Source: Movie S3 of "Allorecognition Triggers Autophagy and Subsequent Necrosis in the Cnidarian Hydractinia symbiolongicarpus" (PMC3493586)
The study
The authors grow pairs of colonies of defined genotype into contact on a cover slip and follow the contact zone by continuous time-lapse microscopy, electron microscopy and drug treatments.

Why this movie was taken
It is part of the drug experiments. An rf/ff colony meets an rr/rr colony; the letters give haplotypes at two linked recognition loci, alr1 and alr2, where the colonies match only in part. They are bathed in 3-methyladenine (3-MA, 1 mM in the methods), an inhibitor of autophagy. The film starts 67 h 40 min after first contact; frames taken after 3-MA was removed, at 152 h, are marked (the label FSW, filtered sea water, appears to be this mark). Single transmitted-light view, no fluorescent marker, 38X. The colonies consist of a stolonal mat with gastrovascular canals, and polyps that can obscure the contact zone. The methods give 9 min between images, with feeding pauses every two days; many file frames seem duplicated, so the exact interval is unsure. No scale bar.

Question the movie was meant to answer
What happens at the contact zone between the two colonies during 3-MA treatment and after its removal?

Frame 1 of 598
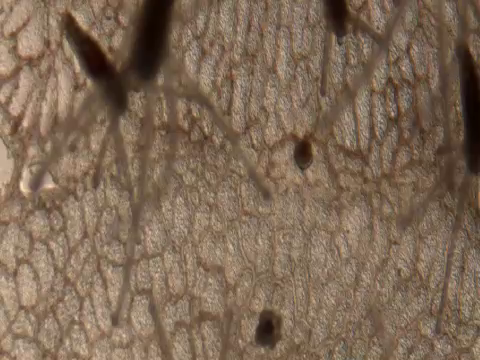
Two hydroid colonies share this field, each a stolonal mat: two ectodermal sheets enclosing a network of endoderm-lined gastrovascular canals, here the darker mesh between paler tissue. Beating flagella and polyp contractions normally drive digested food through these canals. The feeding polyps rise from the mat, and their dark bodies and long tentacles hide part of the contact zone.

When colonies touch, their ectodermal cells compare allorecognition proteins encoded by alr1 and alr2. In other work, sharing an allele at both loci gives stable fusion, sharing at neither gives rejection, and a match at only one often gives fusion that later breaks down. Read in that order, this pair shares only r at alr1. The drug tests whether any breakdown needs autophagy: 3-MA blocks the PI3-kinase that starts autophagosome formation, though it also affects other PI3-kinases.

Nearly three days after contact, the mats are joined. The contact zone probably runs across the middle, where the upper colony's long parallel canals give way to a finer, irregular mesh, and tissue is continuous across most of it. I see no broad band of dead tissue. A small clear opening near one edge may be an unfilled gap or an early separation, and a still frame cannot show whether fluid crosses between the colonies.

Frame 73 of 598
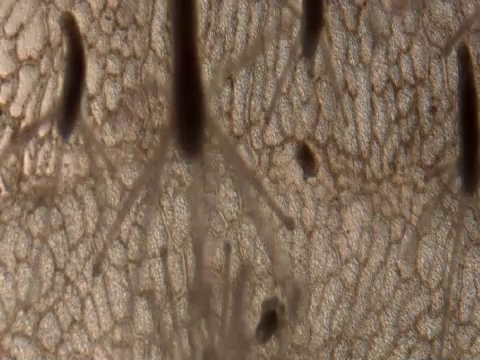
The two colonies are still knitting together under 3-MA. The small clear opening on the contact line narrows steadily and is gone about two-thirds of the way through the interval, and the bare patch beside it at the field edge also fills in. This settles my earlier doubt: the opening was a gap not yet filled, not an early separation. The mat edges probably closed it by ectodermal spreading, with some growth, as fusing mats do elsewhere. Closure does not reveal whether canals have joined or fluid is shared there.

Along the rest of the zone, tissue stays continuous and the canal mesh persists with only local changes in outline and darkness, which could reflect remodelling or changing canal contents. I see no retreating margin or dead band. The polyps keep bending and extending their tentacles, so the drug has not stopped their movement. An untreated pair of the same genotypes began to separate at 52 h 12 min (Movie S1), before this film even starts, so continued union at this age fits a breakdown delayed by blocked autophagy. One pair of each kind could also simply differ in timing.

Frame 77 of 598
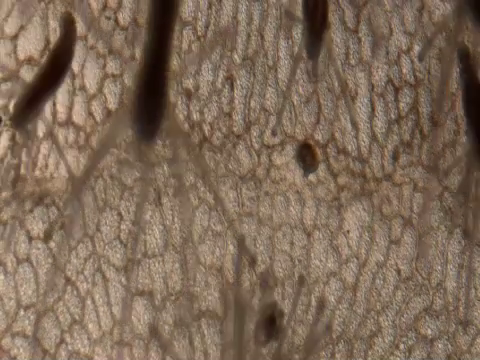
The union holds over this short interval, and the main activity belongs to the polyps rather than the mats. The two large polyps nearest the recently closed gap swing on their bases. The outer one stays almost straight until the last step, then bends sharply toward the field edge, while its neighbour moves steadily the same way. Epitheliomuscular cells shortening on one side of the body column, coordinated by the nerve net, would produce such bending, so 3-MA has left contractility intact.

Their movement uncovers parts of the mat they had hidden, and there the canal mesh runs on without a tear, retreating edge or dead band. The small dark body on the contact line, probably a young or contracted polyp seen end-on, stays anchored and only changes outline slightly, so the tissue beneath it is not being pulled apart. This extends the evidence for intact tissue but does not show whether the drug is what maintains it.

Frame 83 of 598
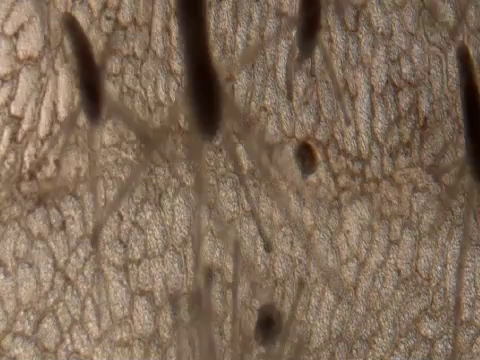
The joined mats stay intact under 3-MA, while the polyps keep changing posture independently. The outer polyp near the closed gap gives up its sharp bend at once, hangs nearly straight for several frames, then ends leaning inward. Its larger neighbour shortens partway through and re-extends as it swings the same way. The polyp at the opposite edge bends in over the mat and is back by the next frame. Bending and shortening probably come from epitheliomuscular contraction, with re-extension against the fluid-filled gut. If frames are minutes apart, these are samples of much faster movements, so the "steady" motion I described earlier may be several unseen swings.

Beside the former gap, the uncovered tissue is paler and carries dark clumps between irregular canals. This could be thin, newly spread mat with canals still forming, or early local damage; with no opening or receding edge, I favour the first. The small polyp on the contact line stays anchored, so separation has not visibly begun.

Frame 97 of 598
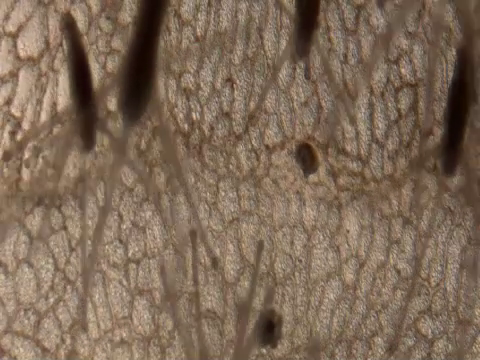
The union still holds under 3-MA, and the seam between the colonies is now easier to follow. The large polyp leans steadily toward its outer neighbour, shortening late in the swing, and exposes mat it had covered. There, and on past the anchored small polyp to the far side, the upper colony's long canals end in a brownish, irregular strip, beyond which the other colony's mesh begins. The strip has not clearly widened or opened. It could be dense tissue where the two canal systems are being remodelled, or cells under early stress from the partial mismatch; transmitted light cannot tell these apart.

The pale patch beside the former gap, with its dark clumps, looks clearer midway, then tentacles cover it again. I still favour thin mat, but less confidently, since local thinning or loss of tissue would look similar. The opposite polyp also swings inward, so contractility persists.

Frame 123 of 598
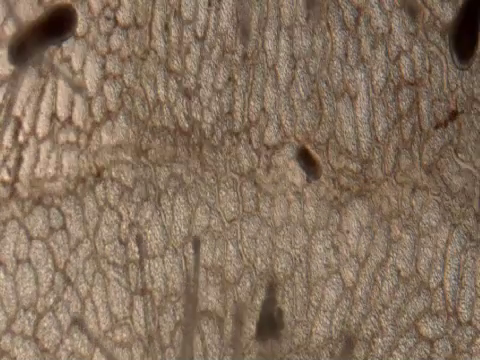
The colonies remain joined under 3-MA, and the largest change comes abruptly at the end. The feeding polyps mostly swing modestly; exceptions are a brief sharp bend of the outer one toward the field edge and one shortening of the largest. In the last two steps they first tip over sideways and then withdraw or lean out of view. A coordinated contraction could do this, but so could disturbance during a feeding pause, so I would not read it as a response to the other colony.

Their departure exposes the mat beside the former gap: an ordered mesh of long canals now reaches the seam where I saw dark clumps, which supports young mat being remodelled over tissue loss. The brownish strip can be followed nearly across the contact zone, with no opening or retreating edge. Small dark clumps appear on the strip midway beyond the small anchored polyp, change shape and spread for several frames, and are gone from there at the end, when a short dark streak lies in the upper mat, slanting across the canals. Bodies that move and disappear like this are probably food or egested waste rather than dying cells. A spot near the former gap persists and stays unexplained.

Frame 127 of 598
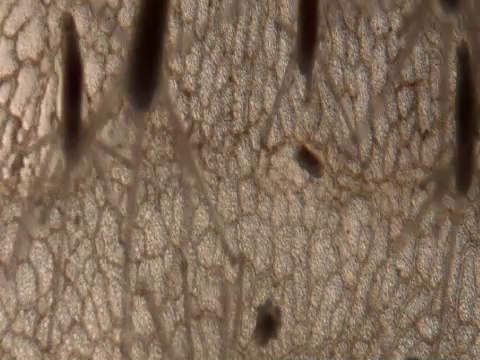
The upper colony's feeding polyps relax and extend again within a few frames, so their withdrawal was a temporary contraction, not loss of polyps. One reappears first near the middle of the upper edge; then the two beside the former gap and the one at the opposite edge lengthen, spreading tentacles over the seam. The nerve net and hydrostatic gut therefore still work in 3-MA.

The short dark streak in the upper mat is gone by the next frame, before a polyp could hide it, which argues against dying cells. It lay slantwise across the long canals rather than along one, so loose food or waste on the surface is likelier than a bolus inside a canal, and its loss says nothing about gut flow. The dark spot near the former gap lasts one more frame before tentacles obscure it, so its nature stays open.

The mats remain joined: the brownish strip is still visible beyond the small anchored polyp, with no opening or receding edge. Near the former gap, tentacles hide too much to judge.

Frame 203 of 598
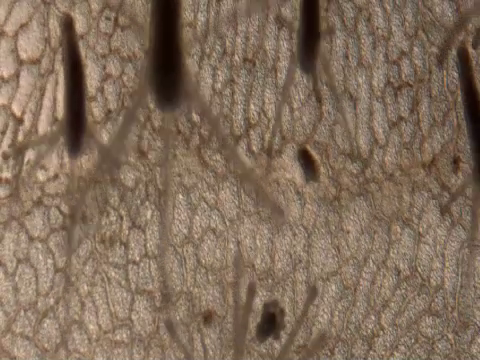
The two colonies stay joined under 3-MA, and neither visibly withdraws from the other. The brownish strip still separates the long upper canals from the lower mesh beyond the small anchored polyp. It has no opening, and its slight changes in density do not amount to steady widening. An untreated pair of these genotypes began separating at 52 h 12 min (Movie S1), whereas here no cleft or double margin has formed well after that age. The drug may therefore be holding the conflict in check, although a single pair of each kind cannot prove it.

Both colonies keep behaving normally. The upper polyps swing and shorten slightly, and tentacles from the lower colony's polyps continue to reach in around its end-on polyp, so its polyps are active too.

A dark clump and a smaller spot appear over the lower mat, away from the seam; the clump stays several frames and shifts before it goes, which favours food or waste over localized cell death. A small brown body on the strip beside the opposite polyp shows when that polyp leans away. It could be a young polyp bud or a clump of damaged tissue.

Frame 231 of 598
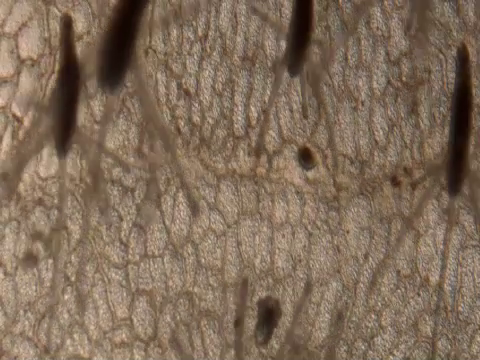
The two colonies still share continuous tissue under 3-MA, but the contact zone now looks more like a boundary between them. Midway the upper polyps withdraw together, re-extend by the next frame, and withdraw again in the one after. Two remain in view each time as short, dark bodies with stubby tentacles, so this is muscular contraction. Repeating so quickly, it could be spontaneous colony-wide contraction, though a disturbance is not excluded.

Their withdrawal bares the seam from the former gap to the far side. It is a pale, grainy strip with few obvious canals crossing it, edged by a fairly sharp line on the lower colony's side, and much of that line stays visible afterward. The canals there may be narrowing or being rerouted, an early sign of demarcation, although part of the clarity comes from less cover. Nothing opens or recedes.

Beside the former gap, a pale, speckled patch recurs, so I am less sure that this is only healthy young mat. Dark bodies on the strip near the opposite polyp shift and sometimes appear in pairs. Clumped debris or damaged cells now seem likelier than a single polyp bud, but neither is proven.

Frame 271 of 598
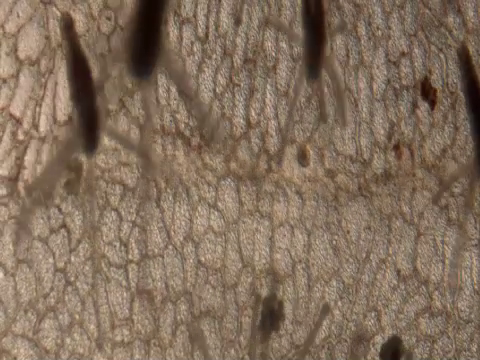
The two colonies remain joined under 3-MA, but the small body anchored on the seam is fading. It pales and shrinks stepwise while its neighbours stay dark: its dark area roughly halves and its contrast falls by nearly a third, leaving a small, paler but still distinct body. If it is a polyp, as I supposed, it is probably being resorbed or emptying its gut; a tight contraction would more likely leave it dark, and detachment would be abrupt. This is a local change on the contact zone, though one polyp cannot show that the partial mismatch caused it.

Around it the strip looks somewhat broader and more diffuse toward the former gap, with few distinct canals, consistent with canals being lost or rerouted. Shifting tentacles make this uncertain, and no opening or retreating margin appears.

A granular clump appears abruptly on the upper mat, stays several frames, then jumps sideways across many parallel canals and compacts. It is probably loose food or egested waste, not dying tissue. The dark bodies near the opposite polyp drift from the seam into the upper mat, which weakens the polyp-bud reading further.

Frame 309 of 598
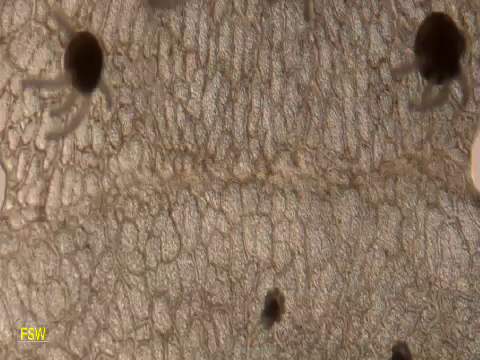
The colonies have come through the 3-MA treatment still joined along the seam, and the FSW mark now signals that the drug has been removed. Until then the contact zone barely changes: polyps sway, dark clumps shift on the mat or appear below the outer polyp near the former gap, and the seam body goes on fading.

At the changeover, the polyps in view become short, rounded and dark with stubby tentacles. They could be swollen with food or contracted after handling. The clumps vanish, as loose waste washed away would. A faint remnant of the seam body is still there, which supports gradual resorption over detachment.

The bared strip remains continuous and irregular, with few clear canals crossing it. Smooth-edged clear openings now show at both field edges near the seam, the larger beside a brownish patch with few canals. They are not evidence of separation: the view was reframed at the changeover, turned by about 3° and now takes in roughly 13% more tissue across, and both openings lie outside the area seen before. They are probably the free notches at the two ends of the contact zone, already present under the drug. Restored autophagy has therefore had no visible effect yet.

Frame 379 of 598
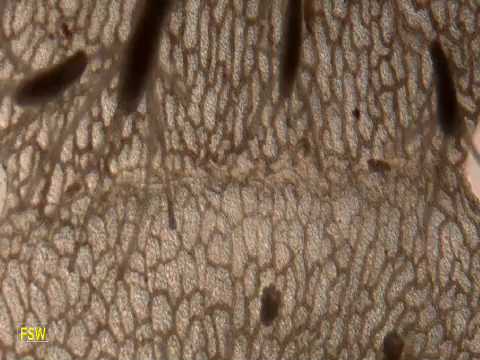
The colonies are digesting a meal and sending it into their canals. The swollen upper polyps swell a little more, then slim and later lengthen, while canals thicken and darken in both mats from about a quarter of the way through. In related hydroids, fed polyps act as pumps that drive such fluid through the colony (PMC4567339), so the rounded polyps I saw at the changeover were probably fed rather than simply contracted.

Filling works as a natural tracer. Canal contrast rises by about half in the upper mat and in the outlying lower mat, but stays flat on the pale strip and rises far less in lower canals beside it. The upper canals peak near mid-interval and then empty, while the lower ones stay full, as two gut systems working separately would. Flow across most of the seam is therefore probably weak or absent.

The brownish patch beside the larger opening regains a canal mesh, so its canals were probably collapsed, not lost. That notch deepens from about 2% to 3% of the field width, mainly on the upper colony's side, so its margin may be drawing back. Near the end, a short, faint bright line appears within the strip toward the smaller opening, the first sharp mark on the seam. Dark clumps reappear late, probably egested waste.

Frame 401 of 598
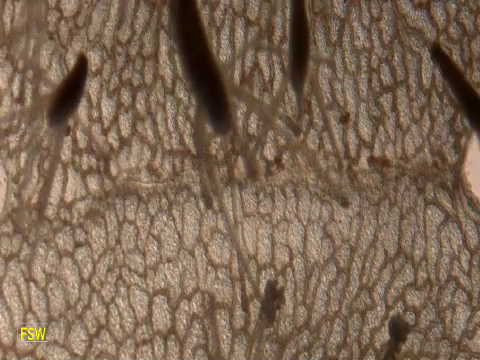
The colonies keep their tissue joined, but the boundary within the joined mat is becoming more organised. Toward the smaller opening, a fine bright line, faint at the start, sharpens early and persists along the strip. It could be an early cleft, a fold under tension or newly secreted chitin; it has not widened into a gap, and the larger opening barely changes. Lower-colony canals still thin or end against the strip. Their darkness varies between frames, and those near it look more distinct at the end, probably through fluctuating filling, while the upper canals look somewhat slimmer as the meal is used or redistributed.

Small reddish-brown clumps stay on the strip, so trapped debris or dying cells are plausible there, whereas a dark spot over the upper mat comes and goes like loose material. Two larger bodies on the lower mat remain anchored, and one now shows a stalk; if I counted these as waste, polyps are likelier.

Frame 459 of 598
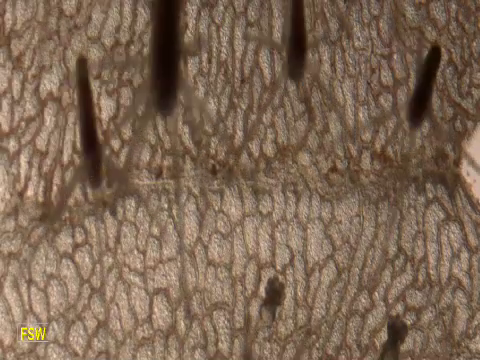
The boundary is becoming a nearly straight seam within mats that are still joined. The fine bright line, at first a short segment toward the smaller opening, persists and by the end continues as broken segments toward the middle of the contact zone, which is well bared once when the polyps contract. Because it lengthens along the strip and stays put while the polyps sway, a tentacle is unlikely. It could be a fold or a shallow cleft between ectodermal layers, or newly secreted chitin.

No gap opens along the line. The larger notch deepens slowly, to about 4% of the field width and twice its first visible depth, because the upper colony's margin draws back while the lower one stays; the smaller notch remains at the opposite edge. Slight retreat at one end of the seam may belong to separation, or only to reshaping of a free margin.

Lower canals still thin or end at the strip, so the two gut systems are probably becoming more fully partitioned. Reddish-brown clumps now dot more of its upper-colony side, where dying cells or trapped waste are both possible. This follows drug removal, but a canal-poor strip existed under 3-MA, so restored autophagy is not the only explanation. The lumpy, stalked bodies on the lower mat stay anchored, supporting polyps, perhaps reproductive ones.

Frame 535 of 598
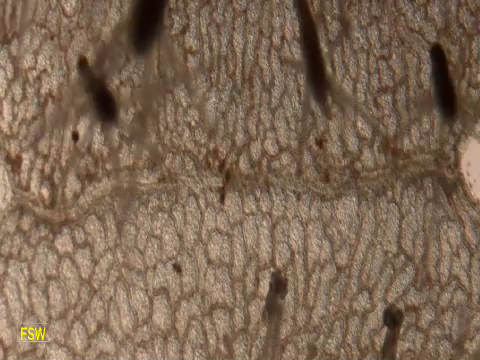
The colonies are turning a patchy seam into a continuous border, although their tissue still shows no clear gap along it. When the upper polyps contract early on, they bare paired bright lines on the strip. Past the middle of the interval a narrow, nearly canal-free band with lines along it runs from the smaller opening to the larger one. Each colony may be re-forming its own ectodermal margin, perhaps with chitin between them; folding under tension remains possible. In an untreated pair of these genotypes, tracings show a similar continuous double border by about 91 h (Movie S2), so this looks like the same separation arriving late. Lower canals stop along the border, consistent with separate gut systems.

The smaller notch now deepens, from about 1% to 2% of the field width, and collects fine debris, while the larger one no longer grows. Any retreat is thus confined to the ends of the seam, and the rest of the border forms in place.

A reddish-brown body appears abruptly across the seam midway and stays, suggesting lodged waste or dead tissue more than a canal link. The sharpening follows drug removal and fits restored autophagy, but time alone could explain it.

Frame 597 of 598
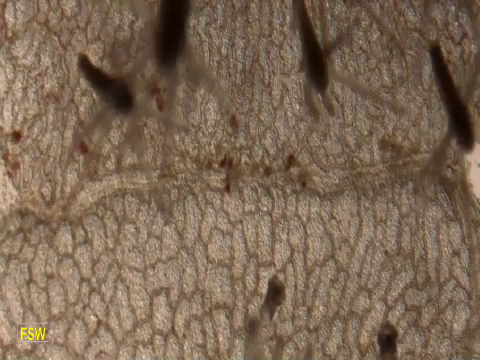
The colonies end the film joined side by side but divided by a border that is settling rather than splitting open. Toward the smaller opening, the smooth, canal-free pale band is already there at the start of this interval and persists, still bounded by fine lines. Lower canals run up to the border and stop, with none clearly crossing. The canals there have probably been closed off or rerouted while ectodermal tissue still bridges the mats. A folded or newly formed double margin, perhaps with chitin, would look similar. The larger notch is stable and the smaller one deepens only a little, so most of the border forms without retreat.

The reddish-brown body lodged across the seam persists with smaller clumps, consistent with trapped waste or dying cells. A clump over the upper mat shifts and disperses, and a spot on the lower mat disappears, as loose material would. The polyps still swing and extend, so damage is not colony-wide.

Overall, union persisted under 3-MA far longer than in an untreated pair, which began separating at 52 h 12 min (Movie S1), and the sharp border formed only after removal, as expected if autophagy drives breakdown. A canal-poor strip appeared during treatment, however, and a pair left in the drug would be needed to exclude a slower breakdown that needed only time.

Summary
Each colony is a mat of ectodermal sheets around canals that carry food from the polyps. Partners matching at only one recognition locus, as this pair appears to, often fuse and later separate in other work; an untreated pair of these genotypes began to separate at 52 h 12 min (Movie S1). Here, from 67 h 40 min after contact, the mats were already joined under 3-MA, and they closed a remaining gap by about frame 48. The union then held, but by about frame 231 a pale strip with few obvious canals marked the seam, and a small body on it, probably a polyp, faded from about frame 226 to a faint remnant by frame 308. The mark for drug removal (152 h) starts at frame 309, where the view was also reframed more widely, bringing two clear notches at the ends of the seam into the field. The polyps then looked fed and canals filled on both sides (to frame 379), but not on the strip. A short bright line appeared on it by about frame 366–374 and lengthened, giving a nearly continuous, canal-poor border by about frame 520 that lasted to the end. The notch at one end deepened to about frame 450 and the other later, each by roughly 1–2% of the field width. The tissue never split visibly between them, and polyps kept moving throughout. Before removal frames average about 16 min apart, pauses included; times after 152 h cannot be fixed.

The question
During 3-MA treatment the colonies stayed joined, with no retreat, cleft or broad dead band, although a canal-poor strip had appeared by about frame 231. After removal the seam became a sharp border that few or no canals cross, with reddish-brown clumps along it and slight retreat only at its ends (compare frames 231, 379, 535 and 597). The untreated pair had a continuous double border in tracings by about 91 h (Movie S2), whereas this pair had none at 152 h and formed one only after the drug was withdrawn. This fits 3-MA delaying the breakdown and autophagy being needed for it, but does not prove it: one pair of each kind is shown, no pair was left in the drug, feeding apparently coincided with removal, and 3-MA affects other PI3-kinases. Transmitted light cannot show whether the border is a cleft, a fold, chitin or a double ectodermal margin, or whether cells died.

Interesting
1. After the apparent meal, canal contrast rises by about half in both mats but stays flat on the strip (frames 309–379), and the upper canals empty while the lower ones stay full. The gut systems may separate before the sharp border forms. Fairly confident about the poor crossing, less about the order. Test: feed one colony fluorescent food and follow it across the seam at intervals.

2. Reddish-brown clumps gather late along the seam and over the upper mat, with few over the lower one (frame 597). This could mean one-sided cell damage, or waste from the upper polyps. The asymmetry is clear, its cause is not. Test: cell-death staining and electron microscopy with genotype-marked colonies, repeated with positions swapped and without food.

3. The presumed polyp on the seam fades gradually during 3-MA treatment, leaving a remnant, while others persist. Conflict may starve or resorb polyps there despite the drug. Low confidence: one case. Test: track many seam and distant polyps in compatible and partly matched pairs, with and without 3-MA.

